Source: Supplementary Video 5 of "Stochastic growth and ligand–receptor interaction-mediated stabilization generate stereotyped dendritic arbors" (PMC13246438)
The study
The authors film the branched dendrites of the sensory neuron PVD in living worms immobilised with levamisole, and test what the dendritic guidance receptor DMA-1, its co-receptor HPO-30 and extracellular ligands such as SAX-7 do in shaping the arbor.

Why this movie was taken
It is one of a set comparing wild type with receptor and ligand mutants at the L3 and L4 larval stages. This one shows a dma-1(ΔLRR) mutant at L3 (label in frame), in which the extracellular leucine-rich-repeat domain of DMA-1, the ligand-binding part, is deleted from the endogenous gene; the transmembrane and intracellular parts remain. Single panel, greyscale: a fluorescent marker of PVD shape (exact marker not stated for this movie). Spinning disk confocal, ×40 oil objective, maximum projection of 12 planes 0.75 µm apart, one frame every 90 s. The printed clock runs from 00:00 to 120:00 (min:s). Scale bar 5 µm. The paper's PVD morphology images have anterior left and ventral down; this is not marked in the movie.

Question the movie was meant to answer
How do the dendrite branches of this mutant behave over time at the L3 stage?

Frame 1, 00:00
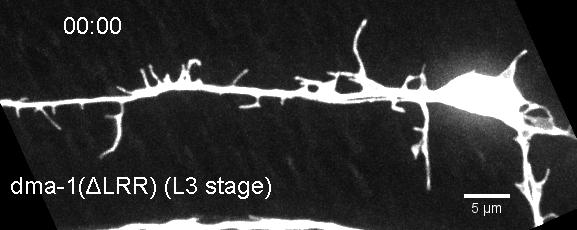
This is PVD, a mechanosensory and cold-sensing neuron that spreads its dendrites between the worm's epidermis and body-wall muscle. In wild type, a primary dendrite runs along the flank. During L3, secondary branches grow out at right angles and turn into T-shaped tertiary branches along epidermal tracks of SAX-7; quaternary branches follow later. DMA-1 on the dendrite reads SAX-7 with MNR-1 and LECT-2, and works with HPO-30 to drive actin assembly, which extends and stabilises branches. This mutant keeps DMA-1's membrane and intracellular parts but cannot bind ligand, so the movie asks what branches do when the receptor persists but cannot sense its track.

The neuron has built its soma and a continuous primary dendrite, so basic polarity and primary outgrowth are intact. It also initiates branches: many protrusions only 1–3 µm long line the dendrite, with a few reaching about 6–10 µm. These longer branches bend, and none forms a clear tertiary T, consistent with failed guidance, though one frame cannot exclude immaturity. Near the soma, neurites enclose small gaps, probably branches running back along or touching the primary dendrite, although projection could merge separate ones. The thick ventral process beside the soma may be the axon. Whether branches are growing or retracting is not yet known.

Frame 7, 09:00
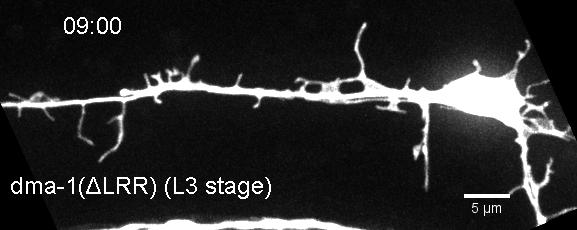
PVD keeps starting and extending branches even though its DMA-1 cannot bind ligand, so neither step here requires ligand sensing by this receptor. On the ventral side of the distal primary dendrite, a nub becomes a branch about 2 µm long by 03:00 and 4 µm by 06:00, roughly 1 µm/min at first. It then slows and kinks at its tip. Probably actin assembly pushes it out, perhaps through the intact intracellular domain and HPO-30, with no bound track to set its course.

Growth and loss occur side by side: the oblique neighbour of this branch shortens to about 2 µm by 09:00, short protrusions turn over within a frame or two, and the soma sprouts a new one. The longest branches barely change, so instability is not uniform.

Some contacts are temporary. The small loop beside the soma opens by 01:30, and a ventral twig meets the primary dendrite at 03:00 but separates by 06:00, favouring touching or overlap over fusion. The larger gaps persist.

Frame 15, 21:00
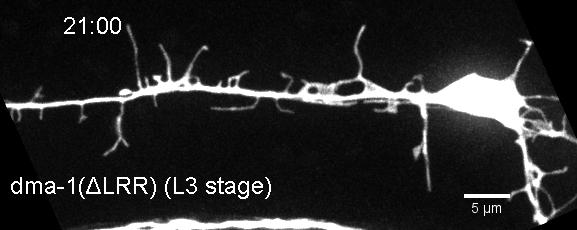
PVD's branches grow quickly but few keep their gains, which suggests that consolidation and guidance are what fail without ligand binding. The dorsal cluster on the distal dendrite shows this best. One twig lengthens from about 3 to 6 µm by 15:00, then falls back to about 4.5 µm. The most distal twig of the cluster reaches nearly 4 µm at 16:30 and gains over 2 µm between 18:00 and 19:30, about 1.5 µm/min, then stalls near 7 µm; a twig between the two rises to about 5 µm. The ventral branch that grew earlier shrinks to under 2 µm, and the new soma protrusion disappears.

Branching itself still works: the neighbouring ventral branch forks by 15:00 and keeps the fork. Elsewhere a ventral twig turns and runs about 5 µm alongside the primary dendrite, only 1–2 µm away, while another beside it curves toward the soma. Intrinsic actin assembly could drive such turns without the SAX-7 track. A curled twig on the ventral process closes into a loop by 15:00, which then narrows, although projection could hide a depth gap.

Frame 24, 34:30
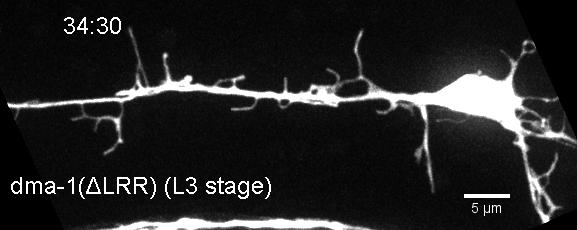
PVD's branch tips keep exploring, and when one grows it often curves, folds or veers off at a sharp angle. The clearest case is a side branch on the ventral process behind the soma. It shortens to about 1.5 µm by 24:00, shoots out to about 6.5 µm by 27:00 (roughly 2.5 µm/min at its fastest) and doubles back toward the soma. It then forks at the bend, loses the returning arm by 33:00 and keeps the new one. Probably actin assembly restarts at a new site while the old arm collapses, with no ligand track to favour either direction.

Elsewhere the long oblique dorsal twig collapses to a nub, the twig running beside the primary dendrite halves, and a hooked dorsal soma protrusion comes and goes.

Contact has mixed outcomes. A dorsal side twig reaches its neighbour at 30:00 but withdraws by 33:00, and the large dorsal gap near the soma opens by 30:00, then closes again by 34:30. The once-shrinking ventral branch and its forked neighbour each send an arm toward the other; the arms meet by 28:30, and that bridge lasts through 34:30. Wild-type tertiary branches usually retract after contact (PMC6605669), so self-avoidance may be slow here. Projection could hide a gap, however, and a wild-type L3 neuron in a companion movie also holds one sister contact for about 30 min, so this alone does not show a defect.

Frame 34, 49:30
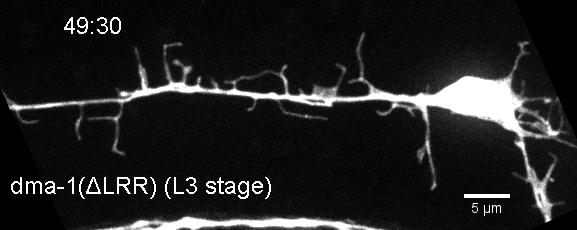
PVD's contacts between its own branches come apart even after many minutes, so its dendrites are probably touching rather than fusing, and self-avoidance may be slow rather than absent. The ventral bridge between the two distal branches holds through 48:00, about 20 min after it formed, then its arm ends just short of the neighbour at 49:30. The large dorsal gap near the soma opens for a second time by 46:30, as the arm that closed it pulls back. A new contact forms meanwhile: a dorsal twig arches about 6 µm toward the soma, growing mostly between 43:30 and 45:00, and by 45:00 already meets a neighbouring twig. They stay joined while that neighbour extends past the contact by 49:30.

Direction remains unsettled. The distal dorsal twig forks by 43:30, loses its upper arm, points away from the soma at 46:30, then carries a right-angled arm toward it at 49:30. This looks like half a T but follows rapid reversals, as if actin-driven tips are sampling without bound SAX-7 to hold one course. Its oblique neighbour shortens from about 6.5 to 4.5 µm. A ventral twig gains about 5 µm alongside the primary dendrite within the last 3 min, so outgrowth remains vigorous.

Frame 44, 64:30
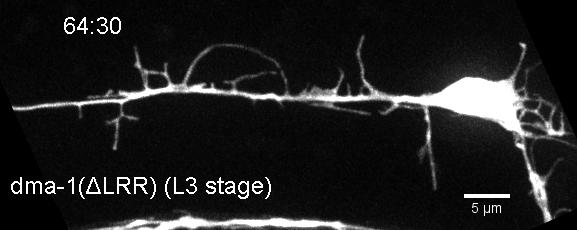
PVD makes its longest outgrowth so far, so neither speed nor reach seems limiting in this mutant. A dorsal twig only 2–3 µm long at 49:30 grows at roughly 2 µm/min, arches toward the soma and meets a neighbouring branch about 11 µm away by 55:30. The contact lasts through 64:30, while the neighbour loses its tip beyond it. The shorter arch that had joined the same neighbour since 45:00 lets go by 61:30, so the neighbour exchanges one contact for another. Probably sustained actin assembly drives the smooth long curve, with no ligand-bound track to straighten it.

The half T was not the start of a stable tertiary branch: its right angle rounds into a curve by 52:30, then the branch withdraws to about 2 µm. Its distal neighbour extends to about 8 µm by 54:00, then loses much of that gain. It puts out a side arm away from the soma at 57:00, which curls into a tiny ring by 60:00 and collapses, then sends another the opposite way that bridges to the withdrawn branch by 63:00. Ventrally, one side arm retracts before two opposed arms appear, and a new neurite nearer the soma grows alongside the primary dendrite, touching a hooked twig at 63:00. PVD therefore keeps branching, but side-arm direction and lifetime remain unsettled.

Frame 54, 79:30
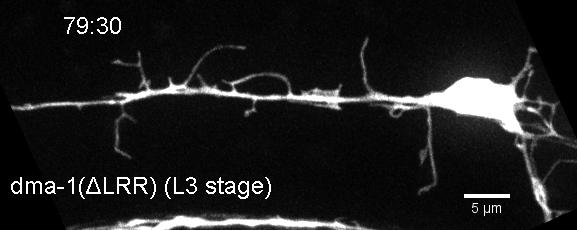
PVD swaps partners at a contact, which again suggests that its branches touch rather than fuse. By 66:00 the long dorsal arch has left its neighbour after about 10 min, and the shorter twig beneath, which had released that neighbour a few minutes earlier, bends in to meet it again. This renewed bridge lasts through 79:30, while the freed arch shortens to roughly 7 µm. The distal bridge also comes apart by 70:30, so self-avoidance probably acts here, but slowly and unevenly.

Some side arms now last longer. By 66:00 the distal dorsal branch carries a 3 µm arm pointing away from the soma at nearly a right angle. It stretches briefly to about 5 µm at 78:00 and is back to 3 µm at 79:30. A half T can therefore persist for more than 13 min without ligand binding, though the opposing arm is missing. Ventrally, the distal branch loses one of its opposed arms and kinks its tip toward the soma by 69:00, whereas the long branch near the soma turns its tip away by 73:30. These opposite turns favour intrinsic actin-driven steering over a shared track.

Turnover continues: a mid-dendrite ventral twig grows about 3 µm by 70:30, then shrinks, and the neurite running alongside the dendrite largely withdraws.

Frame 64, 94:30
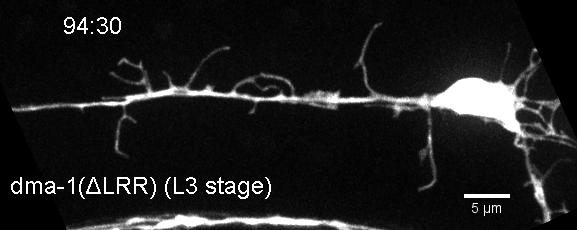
PVD's half T does not mature: the distal dorsal branch keeps its side arm through 84:00, although shortened to about 2 µm, then folds it into an oblique hook by 90:00. By 94:30 it carries a hooked upper arm and a new lower arm about 4 µm long, both pointing away from the soma. A right-angled arm can thus form and last for minutes without ligand binding, but no balanced T has followed.

Elsewhere, growth comes in bursts and new branches usually fail. The long dorsal branch near the soma gains about 2 µm within the single 90 s step to 87:00, then holds. A side arm near its base appears in that same step and is gone by 88:30, a mid-shaft nub at 90:00 is lost by 91:30, and a new spur is present at the bend by 94:30. Probably actin assembly ignites at shifting sites, with no bound SAX-7 to stabilise one.

The ventral ring collapses to a stub by 84:00, whereas the dorsal bridge has now lasted about 28 min, showing how unevenly contacts resolve. A thin curled strand from the bridge's underside appears at 94:30 and heads back toward the primary dendrite. A thin soma protrusion present by 87:00 also survives, and the long ventral branches barely change, so turnover remains local.

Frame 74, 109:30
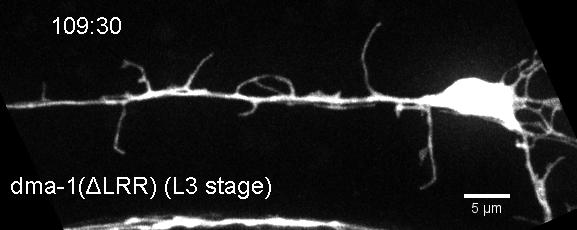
PVD loses most of its recent side growths while its main shafts survive, so branch failure without ligand binding falls mainly on the newest arms. The distal dorsal branch drops its lower 4 µm arm to a nub by 96:00, about 2 µm/min, and its bent upper arm later puts out only short spurs. The side arm of the distal ventral branch is a nub at 96:00 and gone by 97:30. Spurs at two sites on the long dorsal branch each last only a frame or two, without changing its length. The soma protrusion withdraws by 105:00.

Growth continues elsewhere. A ventral neurite extends about 4 µm toward the soma, mostly after 102:00 and with a brief reversal, staying within about 1 µm of the primary dendrite. Normal outgrowth would carry it away, so it may be following its own parent or simply lacking SAX-7 guidance. A new 2 µm protrusion also rises from the bare distal dendrite by 109:30.

The dorsal bridge has lasted about 43 min, so some sister contacts are very slow to resolve. Its curled inner strand meets a spur on the primary dendrite by 96:00 and straightens into a taut strut by about 103:30, as if the joined process shortens or comes under tension; this second contact also holds at 109:30.

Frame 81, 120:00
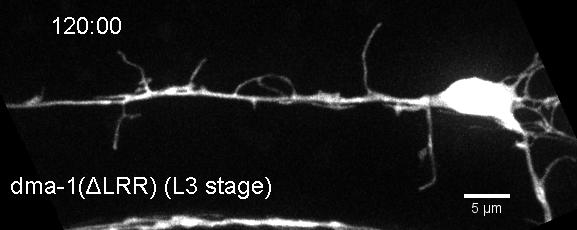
PVD ends the two hours still trading old tips for new ones, so ligand binding by DMA-1 seems unnecessary for starting branches but important for turning them into an ordered arbor. The distal ventral branch loses its tip kink toward the soma by 117:00, then puts out a nub near its base that becomes a 2 µm, nearly right-angled arm by 120:00. Actin assembly has probably restarted at a new site rather than at the old tip.

The distal dorsal branch unfolds its hook and runs obliquely away from the soma, while its neighbour shortens by about 1 µm. The hooked mid-dendrite ventral twig shrinks to a nub by 112:30, and the new distal protrusion folds down to a low spur. The neurite following the primary dendrite gives back 2–3 µm after 114:00, so that course was not stabilised either.

The longest shafts hold, the dorsal bridge has lasted about 54 min, and the strut inside it about 24 min. No balanced tertiary T formed here, whereas a wild-type L3 neuron in a companion movie builds several Ts over the same two hours.

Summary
PVD builds its arbor by pushing out actin-rich branches. Normally, DMA-1 on those branches binds SAX-7, MNR-1 and LECT-2, which guides and stabilises them. Without the ligand-binding domain, PVD keeps its soma and primary dendrite and keeps starting branches, but rarely orders them. At 00:00 it carries many short protrusions and a few longer, bent branches. Growth and loss then run side by side, with outgrowth of 1–2.5 µm/min that often comes in single 90 s bursts. One dorsal twig arches to meet a neighbour about 11 µm away by 55:30, leaves it by 66:00 and later shortens. A distal dorsal branch holds a nearly right-angled arm from 66:00 to 84:00, but it folds into a hook by 90:00. Sister contacts range from brief touches to a bridge lasting about 54 min, to the end. The longest shafts near the soma persist while side arms turn over. At 120:00 there is no balanced tertiary T. Residual receptor signalling through actin assembly probably drives this outgrowth: a full-length DMA-1 that cannot bind ligand promotes disordered outgrowth through HPO-30 and TIAM-1 (PMC12680191).

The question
At L3, this mutant's branches are active but poorly directed: they start, extend quickly, curve or reverse, and most new arms retract within minutes. Initiation and outgrowth therefore do not require ligand binding by DMA-1, whereas stable orientation and T formation probably do. The growth and partial loss of distal dorsal twigs (09:00–21:00), the arch (49:30–79:30) and the failed half T (66:00–94:30) show it best; 120:00 shows the outcome.

Companion L3 movies sharpen this. The wild-type neuron builds several Ts that last, one near the soma from 33:00 to 120:00. The dma-1 null neuron also keeps starting protrusions, but they are mostly under 5 µm. Starting a protrusion may thus need no DMA-1 at all, while sustained elongation seems to need what remains of the receptor in ΔLRR, and order needs its ligand-binding part. Each genotype is one neuron, and nothing labels ligand, actin, HPO-30 or receptor level, so the movies cannot show how the remaining part acts.

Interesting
1. Sister branches stay in contact for very different times, from minutes to about 54 min. DMA-1 binding might help contacts resolve, or UNC-6/UNC-40 self-avoidance, known from other work (PMC6605669), might act unevenly. The wild-type L3 neuron also holds one ventral sister contact for about 30 min, so persistence alone is not a mutant trait. Confidence is low to moderate, since projection can hide gaps. Contact lifetimes could be compared in z-stacks of wild type, ΔLRR and *unc-40* mutants.

2. Neurites repeatedly run alongside the primary dendrite, 1–2 µm away or less (21:00, 49:30, 63:00, 109:30). They may follow their parent or lack a cue to leave it. Trapping of the *kpc-1* kind is unlikely, because that needs excess DMA-1 bound to SAX-7 (PMC4811766). A companion *sax-7* null neuron, labelled L4, shows similar parallel neurites, which fits loss of guidance. Confidence is low to moderate. Path angles could be measured with SAX-7 labelled, and in ΔLRR; *sax-7* doubles.

3. Side tips along the dendrite are fewer in the last half hour than at the start or mid-movie, while long shafts persist. Older shafts may gain microtubules or adhesion as initiation declines. Confidence is low: even a thin shaft that persists dims severalfold, so fine protrusions could drop from view, and light damage or levamisole could contribute. Protrusions could be counted at sparser imaging intervals, with microtubule and actin markers.

